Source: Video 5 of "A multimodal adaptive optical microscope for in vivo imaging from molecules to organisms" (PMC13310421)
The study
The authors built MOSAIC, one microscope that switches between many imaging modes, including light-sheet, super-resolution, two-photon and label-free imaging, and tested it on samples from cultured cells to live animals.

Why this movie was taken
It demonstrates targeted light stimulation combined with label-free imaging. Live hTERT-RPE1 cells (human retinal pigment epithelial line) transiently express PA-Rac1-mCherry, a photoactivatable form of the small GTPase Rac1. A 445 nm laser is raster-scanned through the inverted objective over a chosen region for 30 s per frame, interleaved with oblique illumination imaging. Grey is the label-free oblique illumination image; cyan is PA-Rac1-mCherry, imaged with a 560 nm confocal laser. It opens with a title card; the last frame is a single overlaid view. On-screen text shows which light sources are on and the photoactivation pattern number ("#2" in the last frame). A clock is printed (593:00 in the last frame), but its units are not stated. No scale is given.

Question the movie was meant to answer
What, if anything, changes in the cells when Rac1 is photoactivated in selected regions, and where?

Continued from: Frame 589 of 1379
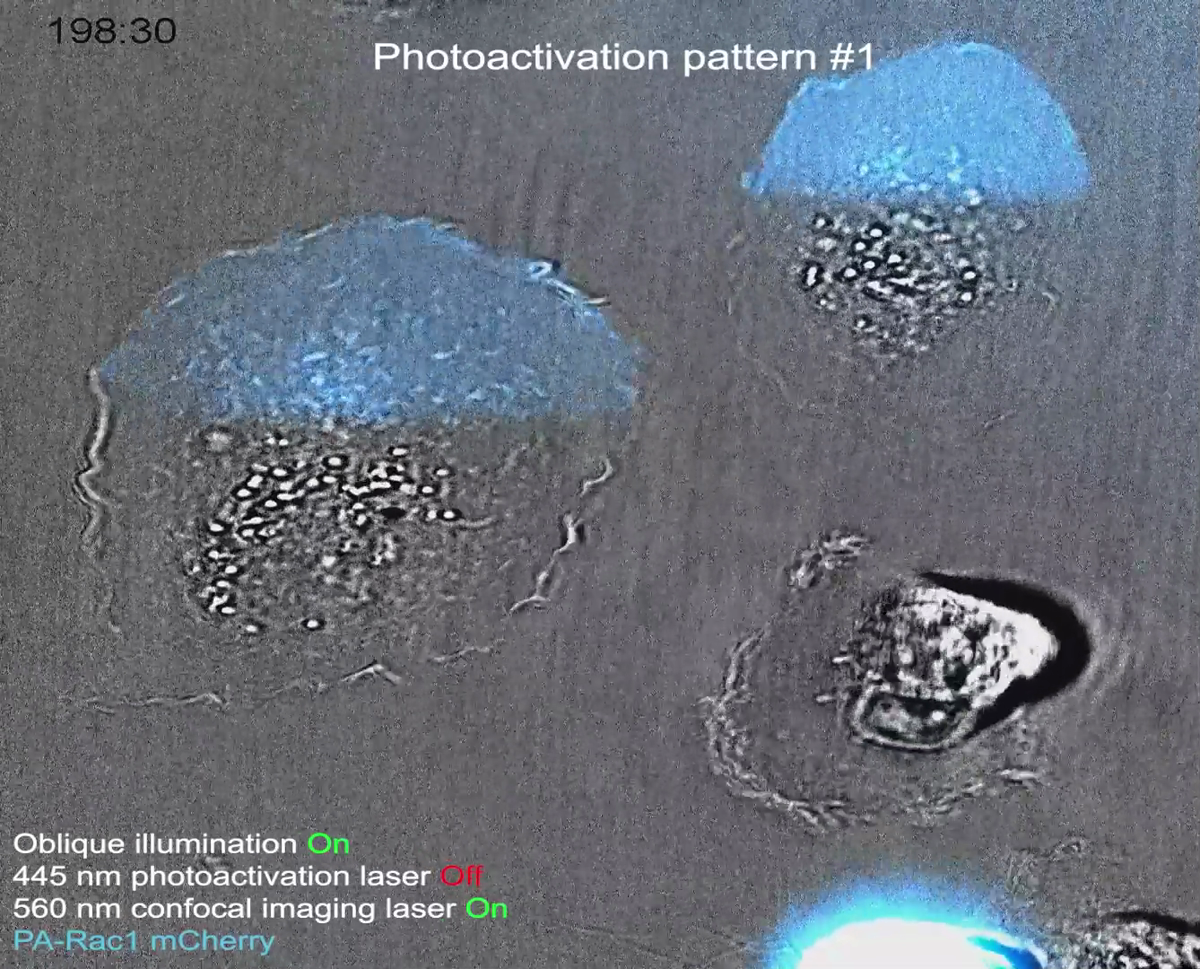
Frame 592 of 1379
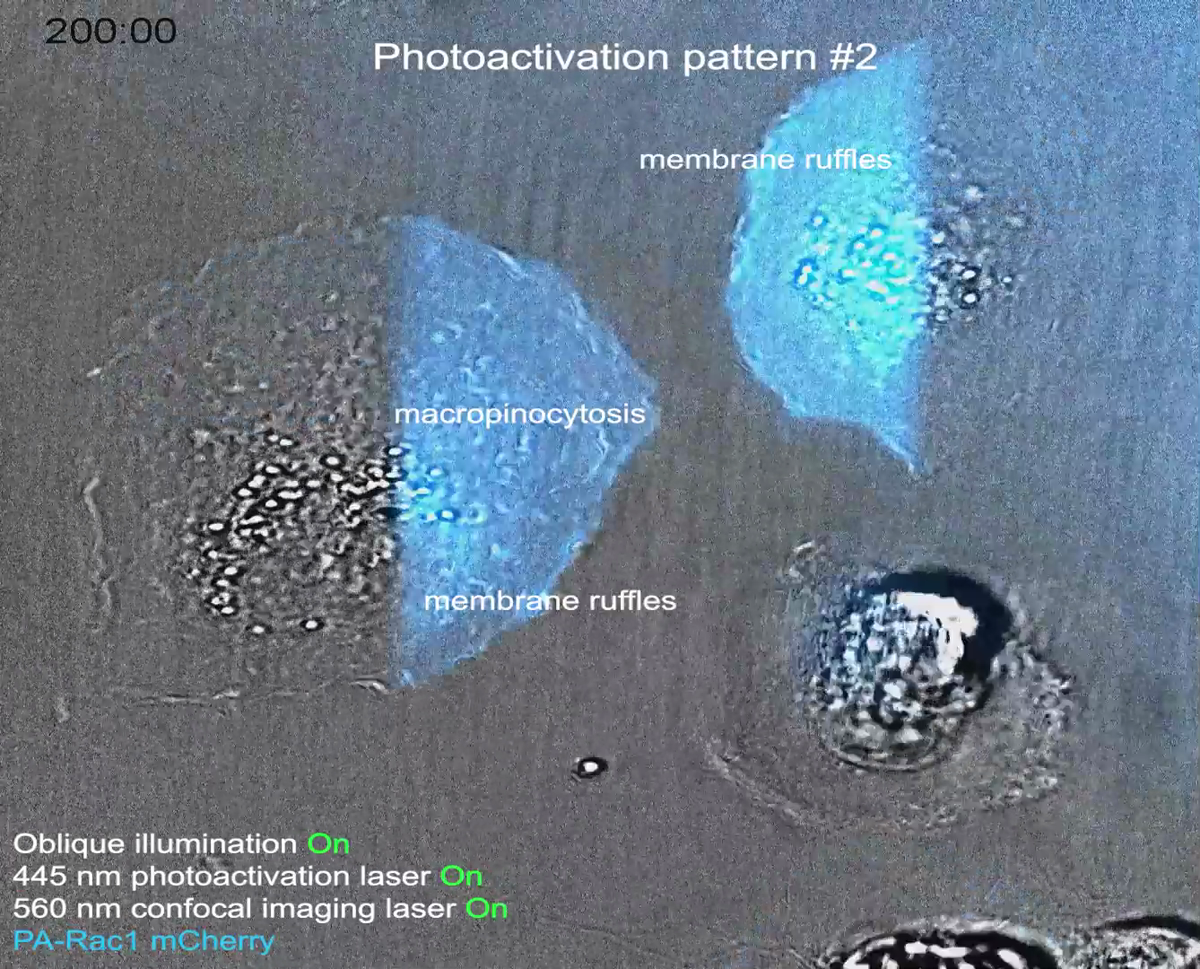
Both mCherry-bearing cells now face the stronger test, with the 445 nm laser back on and pattern #2 covering the sides that face each other: the left cell's right half and the upper right cell's left half. Their former lower halves now carry mCherry and parts of their former upper halves have lost it, so PA-Rac1 was present throughout, as suspected. The left cell's upper right quadrant lies in both patterns.

After at most 1.5 minutes, neither cell has clearly responded. LOV2 opens within seconds, but ruffles usually take minutes to build. The left cell's right-flank folds are actually thinner than at 198:30, and they were already strong in the dark, so later ruffling there must exceed that level. mCherry extends slightly beyond the earlier folds, but this may only reveal a thin lamella that oblique illumination missed. The "macropinocytosis" label seems anticipatory, as no new dark vacuoles are evident.

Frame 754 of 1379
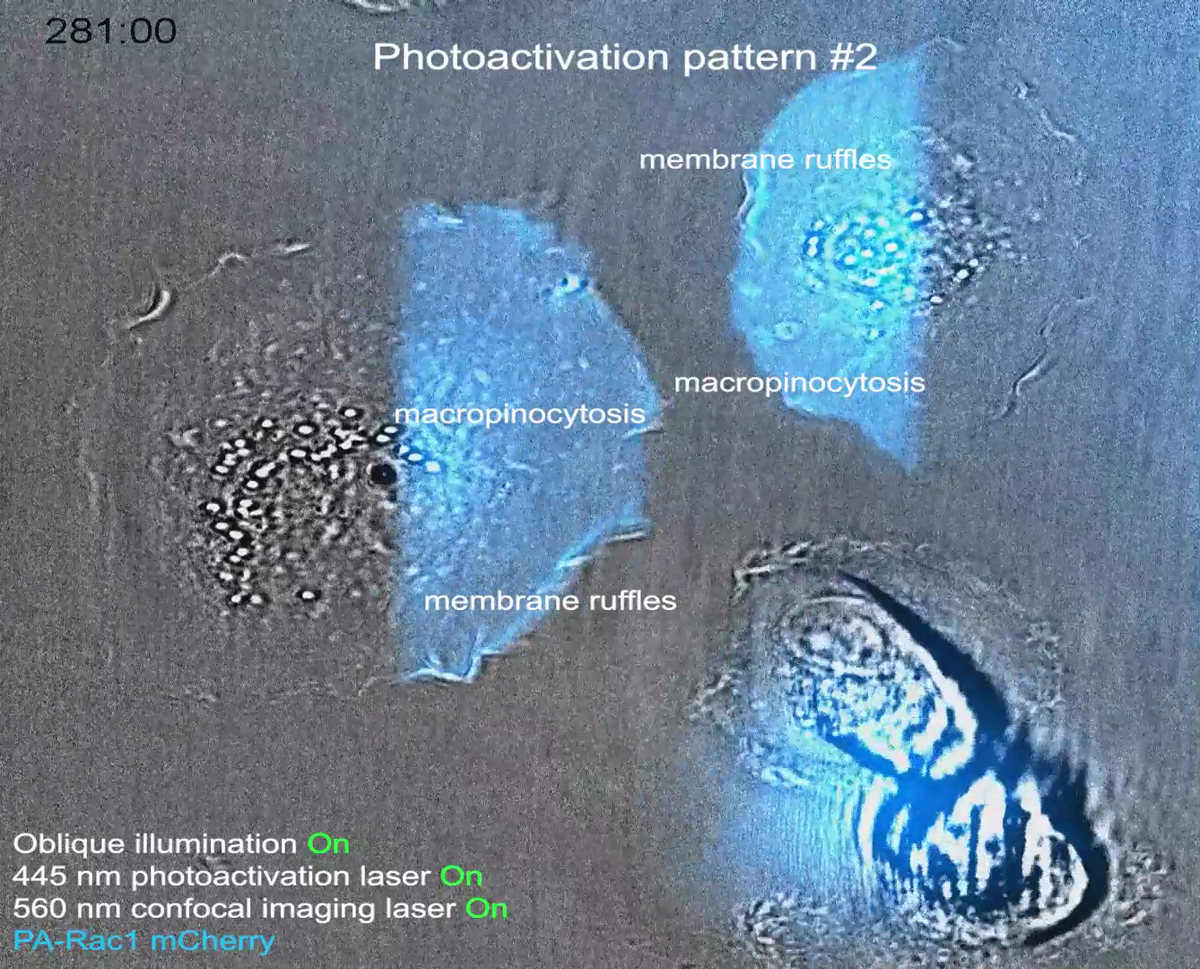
The left cell answers the new pattern within minutes, but by ruffling and engulfing fluid more than by travelling. Thick folds already line its newly lit right flank at 201:30, and by 209:00 fold contrast on the lower part of that flank reaches about five times its level in the last dark half hour. A cluster of mCherry-excluding vacuoles appears behind them at 207:30–210:30 and gives way to a few large ones by 212:00, probably macropinosomes sealing from folded ruffles and fusing. Most are gone or smaller by 227:00, and the lower flank's folding settles at about twice the dark level, so the response is strongest at onset. The speed and place fit PA-Rac1 opening. The flank fills out above and below its tip, yet the tip barely advances, so assembly probably feeds folds as much as adherent lamellipodium. A dark body beside the granules was there at 09:00, so it is a long-lived vacuole or inclusion, not a product of this light.

The upper right cell ruffles along its lit edge and gains a vacuole by about 275:00, without net advance. Folds on its unlit flank, and on the left cell's upper left margin, show control is incomplete.

The refractile cell meets a newcomer and elongates against it. Between 260:00 and 278:00 its lamella passes from the left over the top to the right, opposite to its earlier laps. The out-of-focus mCherry around them, probably the newcomer's, further weakens it as a control.

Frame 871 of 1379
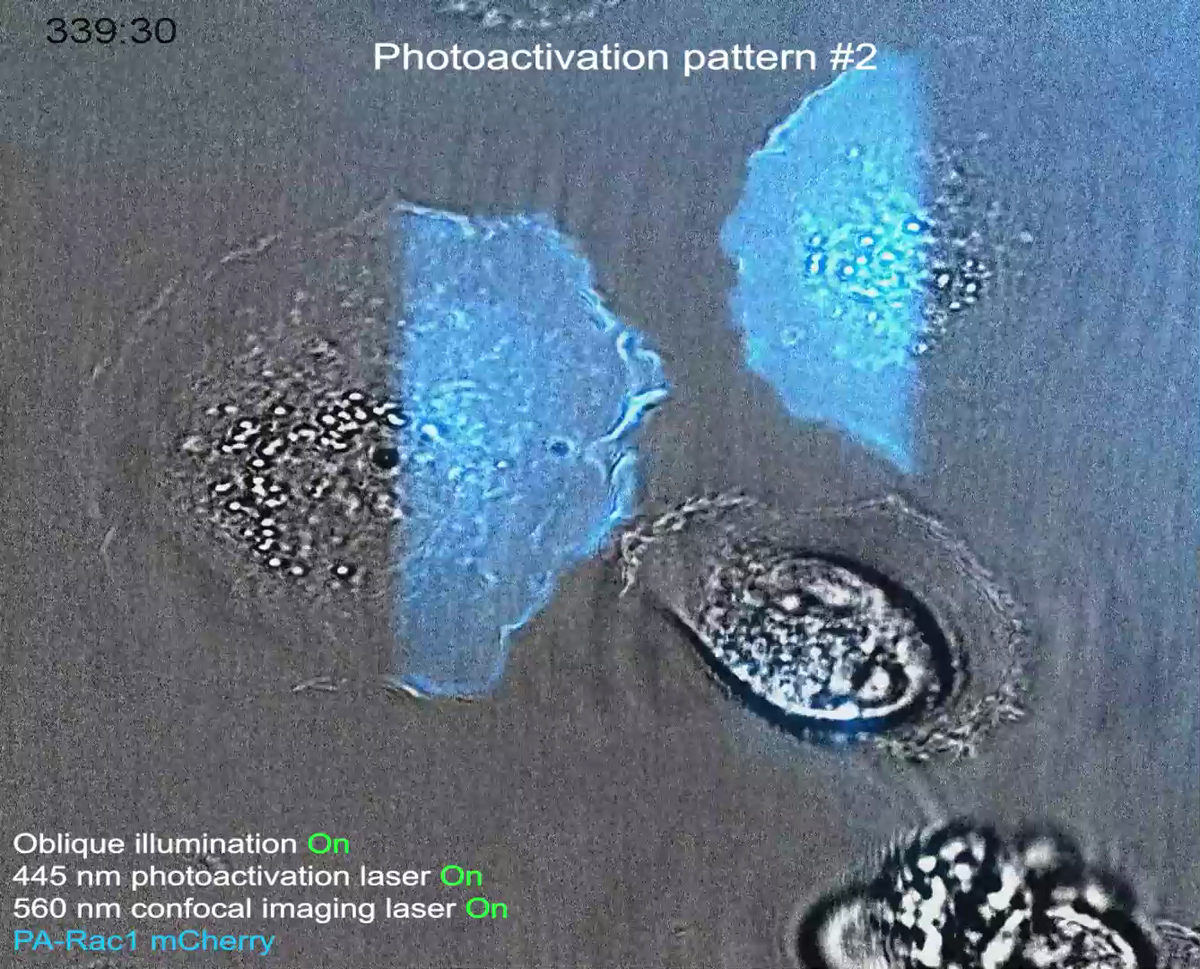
The left cell keeps converting light-activated Rac1 into ruffles rather than travel. Its folds shift along the lit flank and gather thickly around the tip by 339:30, yet the tip has barely advanced since 281:00 and the edge below it draws in slightly. Actin is probably assembling there, but folding upward or flowing back as fast as it pushes out. A new vacuole behind the folds suggests continued macropinocytosis.

The unlit margins of both mCherry-bearing cells ruffle intermittently, then quieten by 339:30. Competition from the lit side could explain this, but the fluctuations make it tentative. The upper right cell still gains little ground.

The refractile cell separates from the newcomer without fully letting go: their broad junction thins by 329:00 to a straight strand that still joins them at 339:30. While the junction was broad, its lamella favoured the free side; it then appears below and finally on the right, as though contact had blocked its circuit. From about 335:00 the lamella also touches the left cell's lit flank, with no visible pull on either cell yet. The mCherry haze fades as the newcomer departs, supporting the newcomer as its main source.

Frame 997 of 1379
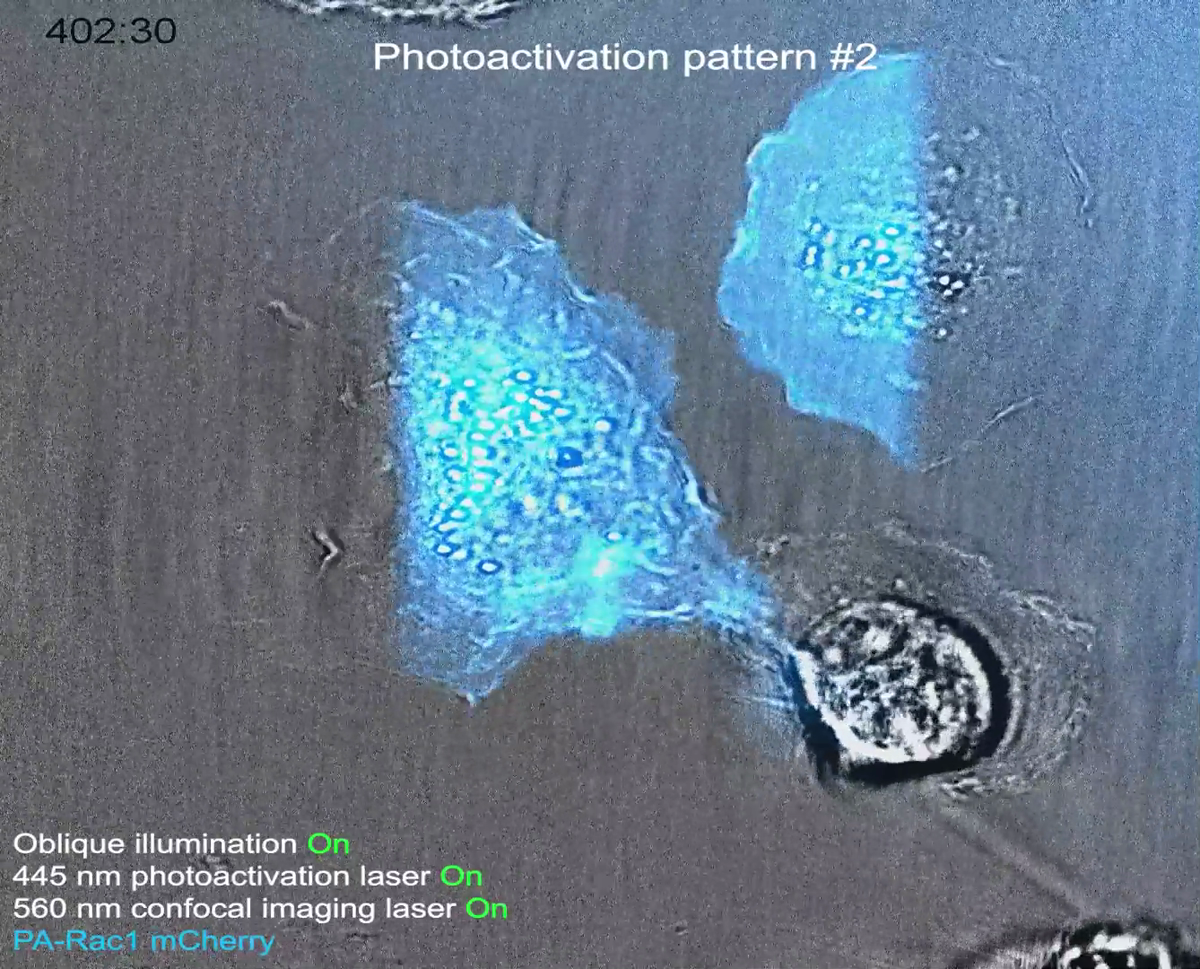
The left cell finally travels toward its lit side, but only after lasting contact with the refractile cell. That cell's lamella draws back from its first touch by about 347:00, then presses onto the lit lower right flank again from about 353:00. By 371:00 bright, mCherry-rich folds pile up at the contact, and by 381:30 the left cell has an arm attached to the refractile body. Its unlit margin draws in gradually from about 371:00; between about 385:00 and 393:30 the rear largely gives way, and the granule-rich cell body moves into the lit half, leaving scattered remnants behind.

Light-activated Rac1 had probably set the front, but contact may have supplied the anchorage for actomyosin to pull the rear free. Alternatively, the refractile cell, which moves off rightward with the arm still joined, may have towed it; that cell is itself still joined by a straight strand to the departed newcomer, so tension could pass along the chain. The stronger central mCherry probably reflects thicker cytoplasm entering the scan, not more construct.

The upper right cell, lit but without that contact, gains no ground and folds well outside its unlit flank. Light alone therefore does not explain the left cell's move.

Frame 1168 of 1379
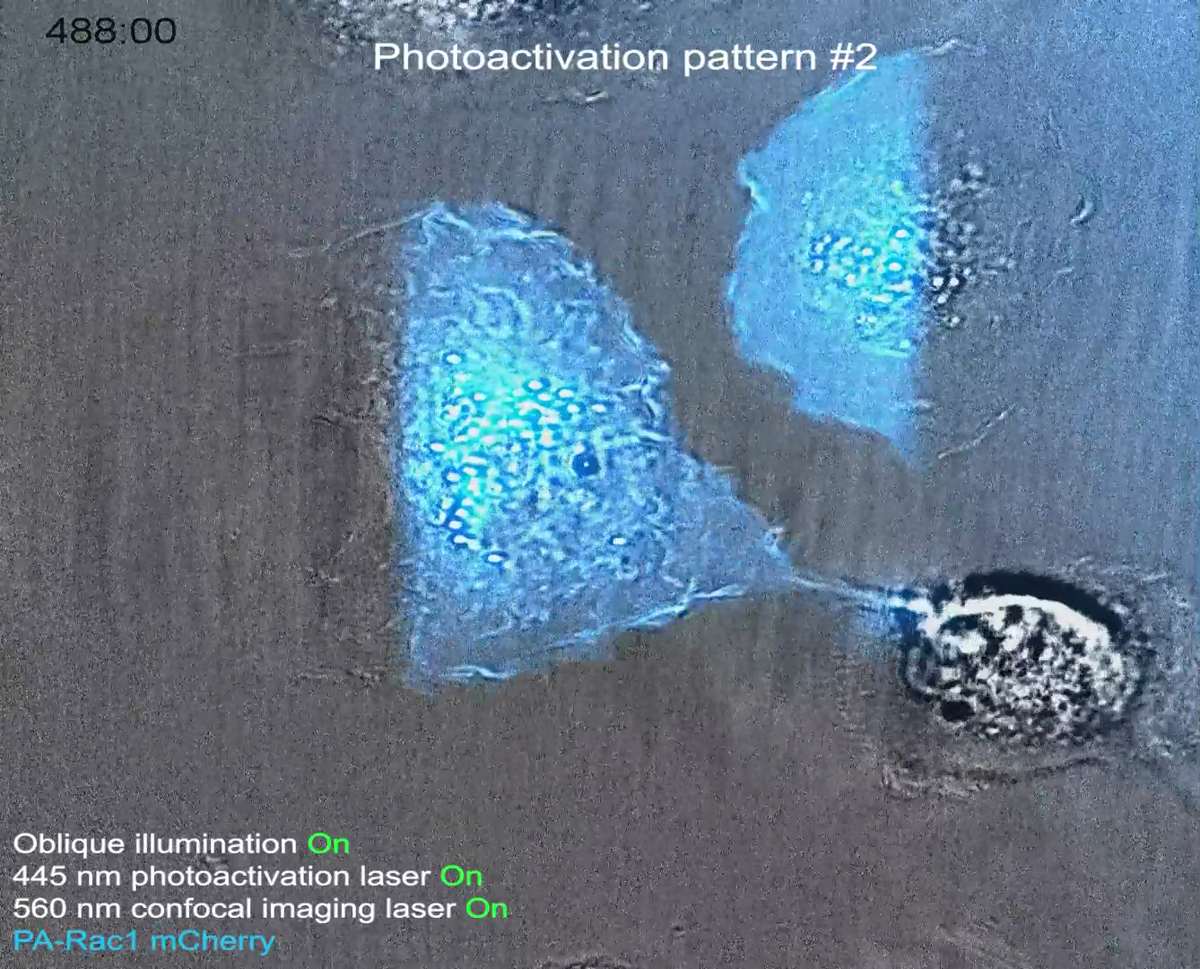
The left cell holds its new position while the arm joining it to the refractile cell is drawn out. The broad, ruffled bridge at 416:00 has narrowed by 437:00 and is a thin, straight tether by 450:30; it thickens briefly around 473:00 as the refractile cell shifts back, then is thin again at 488:00. The refractile cell drifts right overall, still joined on its far side by the older strand. The granule-rich body hardly follows, so towing is not moving it now, which weakens my towing explanation without excluding an initial pull.

The lit flank still ruffles and fills out modestly behind the tether, while the lower margin straightens, suggesting tension along the edge. The mCherry-rich folds there disperse by 431:00. The vacated rear does not regrow, consistent with sustained Rac1 activity keeping the front on the lit side.

The upper right cell gains no ground. Its round vacuole has been present since about 275:00 and drifts from the granules toward the lit edge by 473:00, so it is long-lived rather than newly engulfed. The refractile cell's lamella keeps shifting around its body despite the tether, lying above it at 402:30 and 446:00, so its cycle length varies and does not require a free edge.

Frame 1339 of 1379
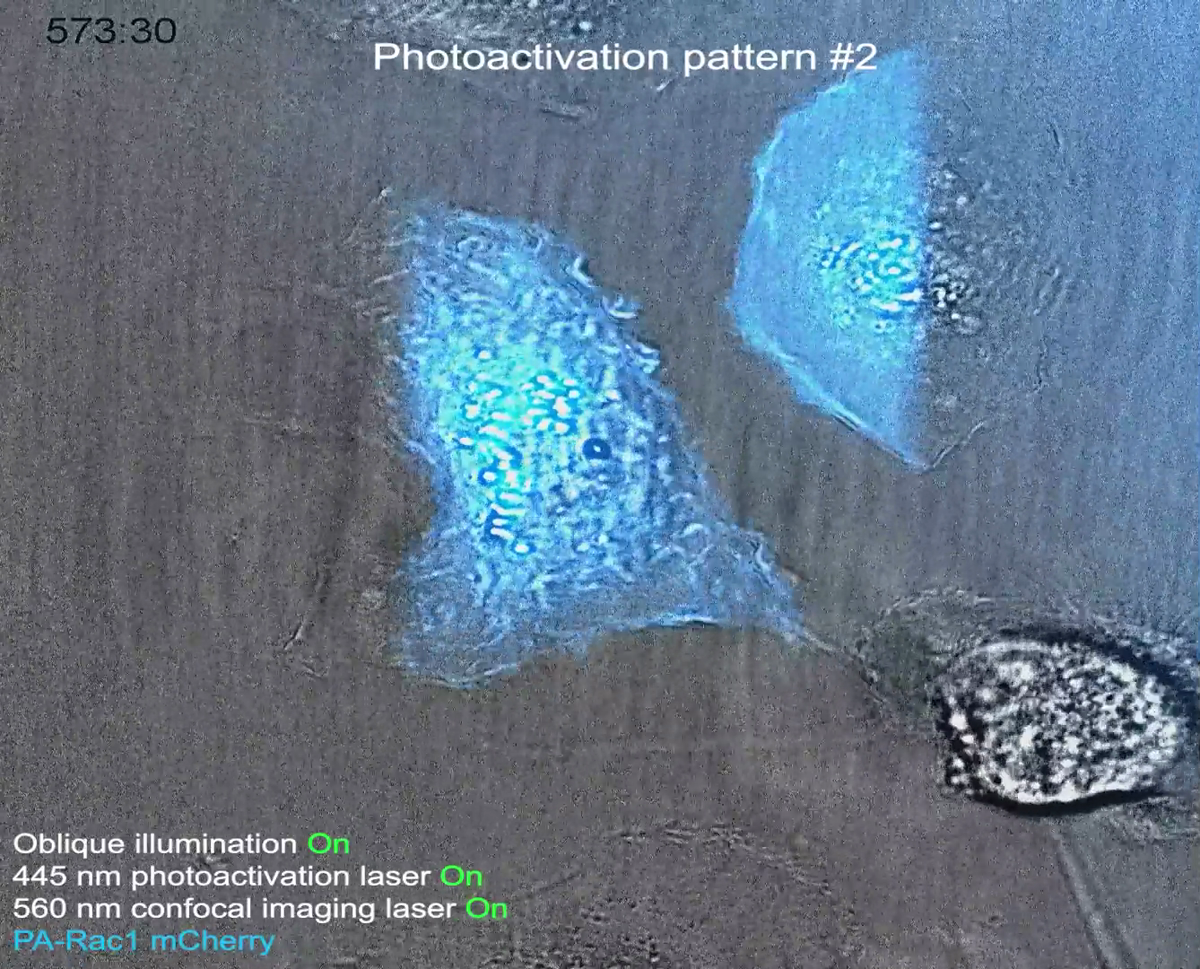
The left cell's rear is now giving way and recovering in turn, rather than its front advancing. The mCherry margin near the scan limit curves inward by about 521:00, refills by 539:00–548:00, then indents again from about 554:00. By 573:30 it curves inward by roughly a tenth of the cell's width between two corners still in place, so a true cell edge has withdrawn into the lit half. Actomyosin is probably pulling in the weakly held rear between remaining adhesions, against renewed protrusion. The lit flank hardly gains ground, while folds spread over much of the cell surface, perhaps because the smaller spread area leaves membrane slack.

The tether lengthens as the refractile cell drifts away, then thins to a faint strand by 573:30; whether it has broken is unclear. The refractile lamella passes from below to the right and then the upper left, the direction of its laps before it met the newcomer, but apparently more slowly.

The upper right cell still makes no net advance. The dark body beside the left cell's granules is unchanged after more than nine hours, confirming a long-lived vacuole or inclusion.

